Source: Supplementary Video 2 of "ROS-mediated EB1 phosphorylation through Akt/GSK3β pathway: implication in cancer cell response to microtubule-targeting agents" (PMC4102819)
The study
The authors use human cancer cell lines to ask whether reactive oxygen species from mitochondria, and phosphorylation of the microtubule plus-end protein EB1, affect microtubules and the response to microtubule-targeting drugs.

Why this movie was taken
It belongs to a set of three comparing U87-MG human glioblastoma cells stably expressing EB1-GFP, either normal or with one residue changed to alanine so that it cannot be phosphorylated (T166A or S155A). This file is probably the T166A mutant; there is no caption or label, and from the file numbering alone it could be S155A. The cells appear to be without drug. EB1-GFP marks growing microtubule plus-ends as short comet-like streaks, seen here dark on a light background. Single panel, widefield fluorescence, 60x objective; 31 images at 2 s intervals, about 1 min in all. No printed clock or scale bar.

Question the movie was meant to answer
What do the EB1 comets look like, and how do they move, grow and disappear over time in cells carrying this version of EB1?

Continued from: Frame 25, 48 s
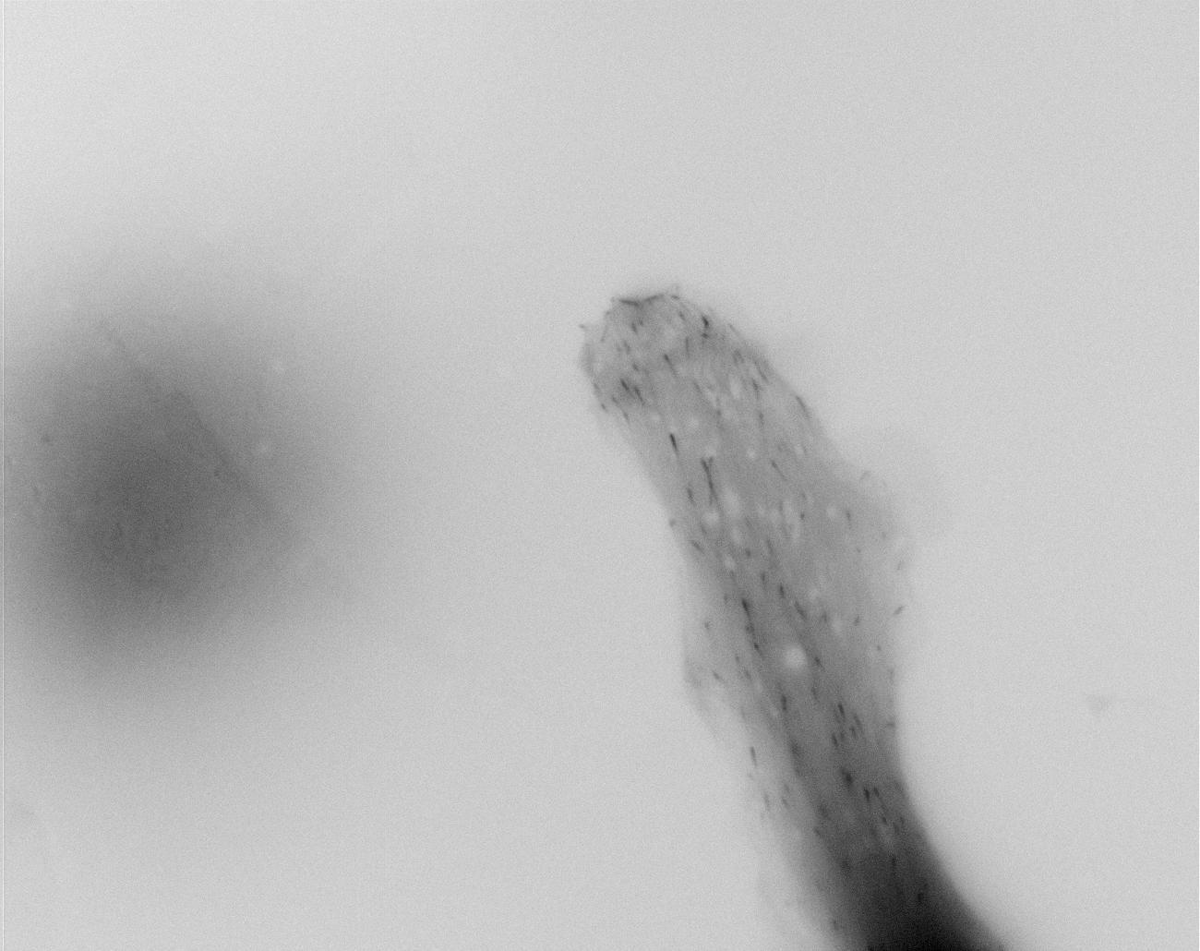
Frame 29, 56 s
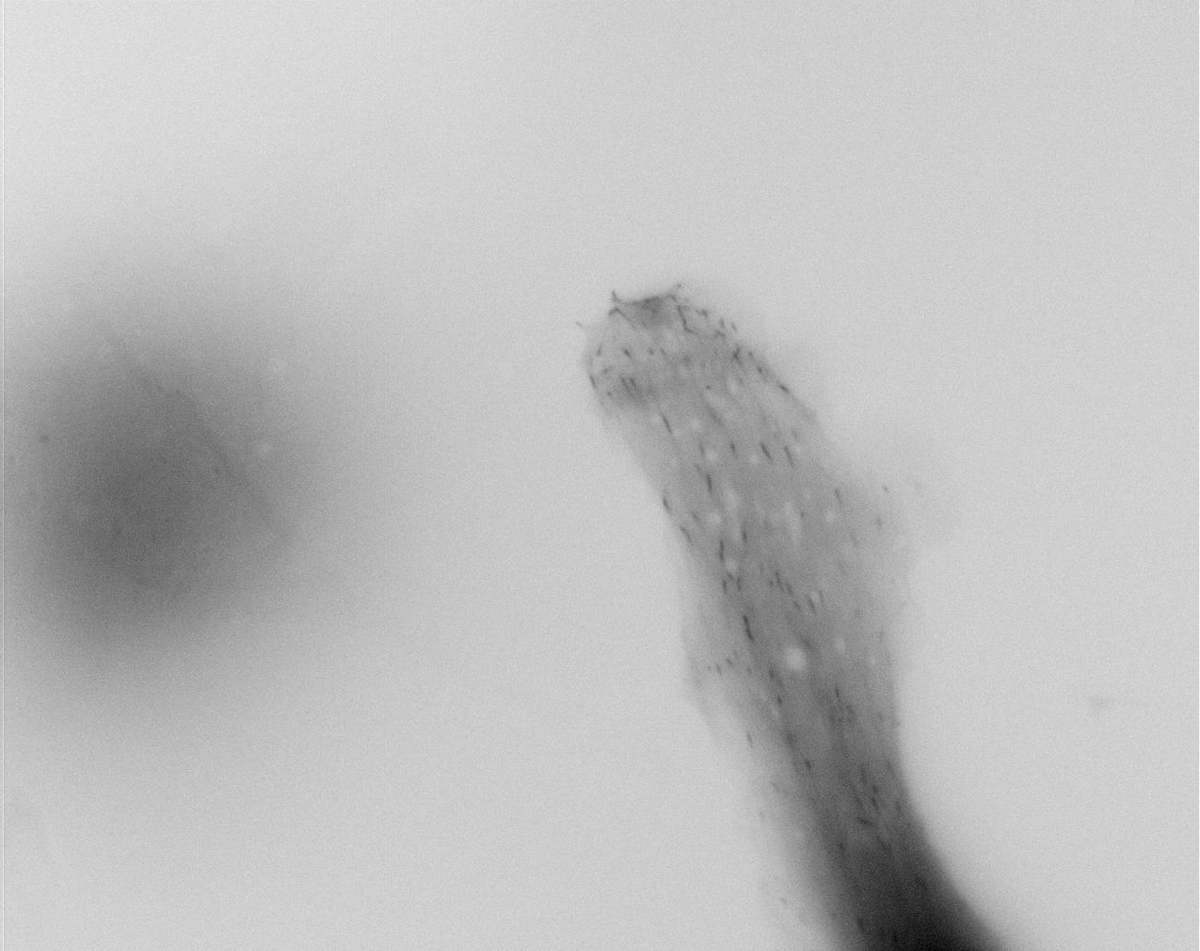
The distal edge now becomes a concave arc with pointed corners, and its corners contribute more than its middle. Between 50 and 54 s the corner facing the neighbour pushes out again with an EB1 signal at its point, while the margin between the corners draws in only slightly. A growing end may be pressing into the corner, or actin may extend it, and tension between adhesions could hold the arc. Diffuse EB1-GFP thickens just behind it.

The knot of comets on the flank has broken up, and one comet leaves it at right angles to the array, growing across the extension toward the neighbour's side at 50–52 s. By 54–56 s it is part of an angular, L-shaped line, as if the end met and joined another track. A growing microtubule can therefore cross the parallel array and still keep its EB1 cap. Below the shoulder, the outward-pointing comet fades after 52 s, consistent with growth stopping at the edge, or loss of focus; the dome above it keeps enlarging. Short comets enter the flap again from 52 s, supporting repeated use of that route. The narrow V resolves into separate comets in file, favouring overlapping ends over unusually long caps.

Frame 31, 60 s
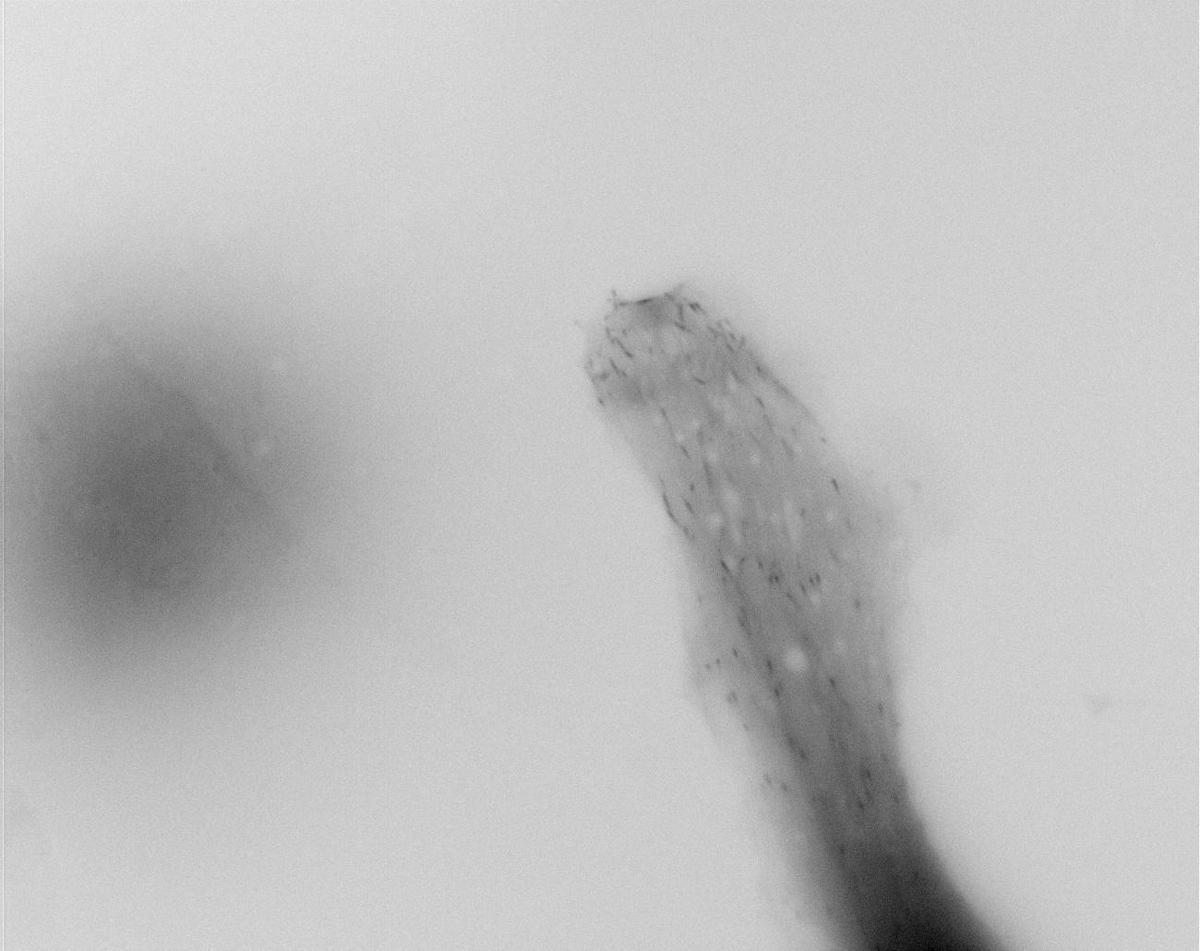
Plus ends keep growing into the distal tip while its edge barely moves. The concave arc from 56 s hardly changes, so tension between its corners is probably now balanced. A thin EB1-GFP line along it becomes sharper by 60 s, either ends following the cortex or folded edge cytoplasm. Just behind, longer oblique comets fan toward the side facing the neighbour, so ends that leave the parallel array still maintain EB1-binding caps.

Behind the tip, comets close up into a longer file on the margin facing the neighbour, again supporting a shared track. In the thin flap, two small comets hardly advance but keep their EB1, suggesting slow growth. The shoulder's outer comets fade while its faint dome still spreads, so the protrusion advances with few growing ends inside. Fewer comets are distinct overall than in the first half minute, but bleaching and slight defocus make this weak evidence for less growth.

Across the minute, this EB1 mutant supports comet formation, tip tracking and loss; moving comets near the distal edge travel at little more than half the speed of those in the thick part. Whether speed or lifetime is altered needs an identified wild-type movie.

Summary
Microtubules extend by adding GTP-tubulin at their plus ends. EB1 binds the young lattice and leaves as it matures, so each comet marks a growing end. In this glioblastoma extension, dozens of ends grow at once along a mostly parallel array, nearly all outward from the thick part of the cell. Comets are lost and replaced throughout: one at the thin flap's rim stalls and is gone by 14 s, and one in the shoulder's corner fades between 24 and 32 s. Clusters beside the large vacuole form and resolve, as expected for crossing ends.

The cell edge also changes. A faint dome spreads on the flank behind the distal edge until about 14 s, then withdraws behind a curved rim that folds inward by 28–32 s. A second dome swells from the shoulder from about 26 s and is still spreading at 60 s. At the distal edge, the corner facing the neighbour retracts from 36 s while the notch beside it fills; the margin then flattens and becomes a concave arc by 52–56 s. Actin or cell pressure probably drives these changes, though neither is reported here.

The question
The movie answers this partly. This EB1 still forms discrete, short, tapered comets throughout the extension (0, 16 and 32 s). They move mainly outward along parallel paths, and near the distal edge moving comets travel at little more than half the speed of those in the thick part, with some turning or splaying (10–16 and 50–60 s). Some disappear within several seconds (10–14 and 24–32 s), consistent with growth stopping, though loss of focus can mimic this. Phosphorylation of the mutated residue is therefore not essential for tip tracking or release, assuming endogenous EB1 is not helping.

The movie cannot show whether speed, comet length or lifetime is altered: there is no identified wild-type comparison or scale, and the mutant's identity is uncertain. Fewer comets are distinct in the last 20 s, but bleaching and slight defocus may explain this. Shrinkage and rescue are not directly visible.

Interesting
First, growing ends can leave the array abruptly. One turns outward at a kink in the margin (10–12 s), and another leaves a knot of comets and grows across the array (48–56 s). Folding of the edge or contact with other microtubules may redirect them. I am confident of the turns but unsure of their cause. Imaging actin and tubulin with EB1, with and without blebbistatin, would test it.

Second, comets repeatedly enter the thin flap along a similar path (28–40 s, again from 52 s). Older microtubules may guide new ends, or one microtubule may be rescued repeatedly. Repeated use is moderately certain, the mechanism is not. Two-colour imaging of tubulin and EB1, with laser cutting of the existing track, would separate these.

Third, the two domes spread with almost no comets inside, so these protrusions do not seem to be pushed out by microtubules. Their smooth outline resembles blebs, which in other cells grow by hydrostatic pressure and can retract when a new actin cortex contracts [PMC3989058]; their very faint EB1-GFP fits thin lamellae better. Their growth is clear, but their type is not. Membrane and actin labels, with an Arp2/3 inhibitor or blebbistatin, would distinguish them.

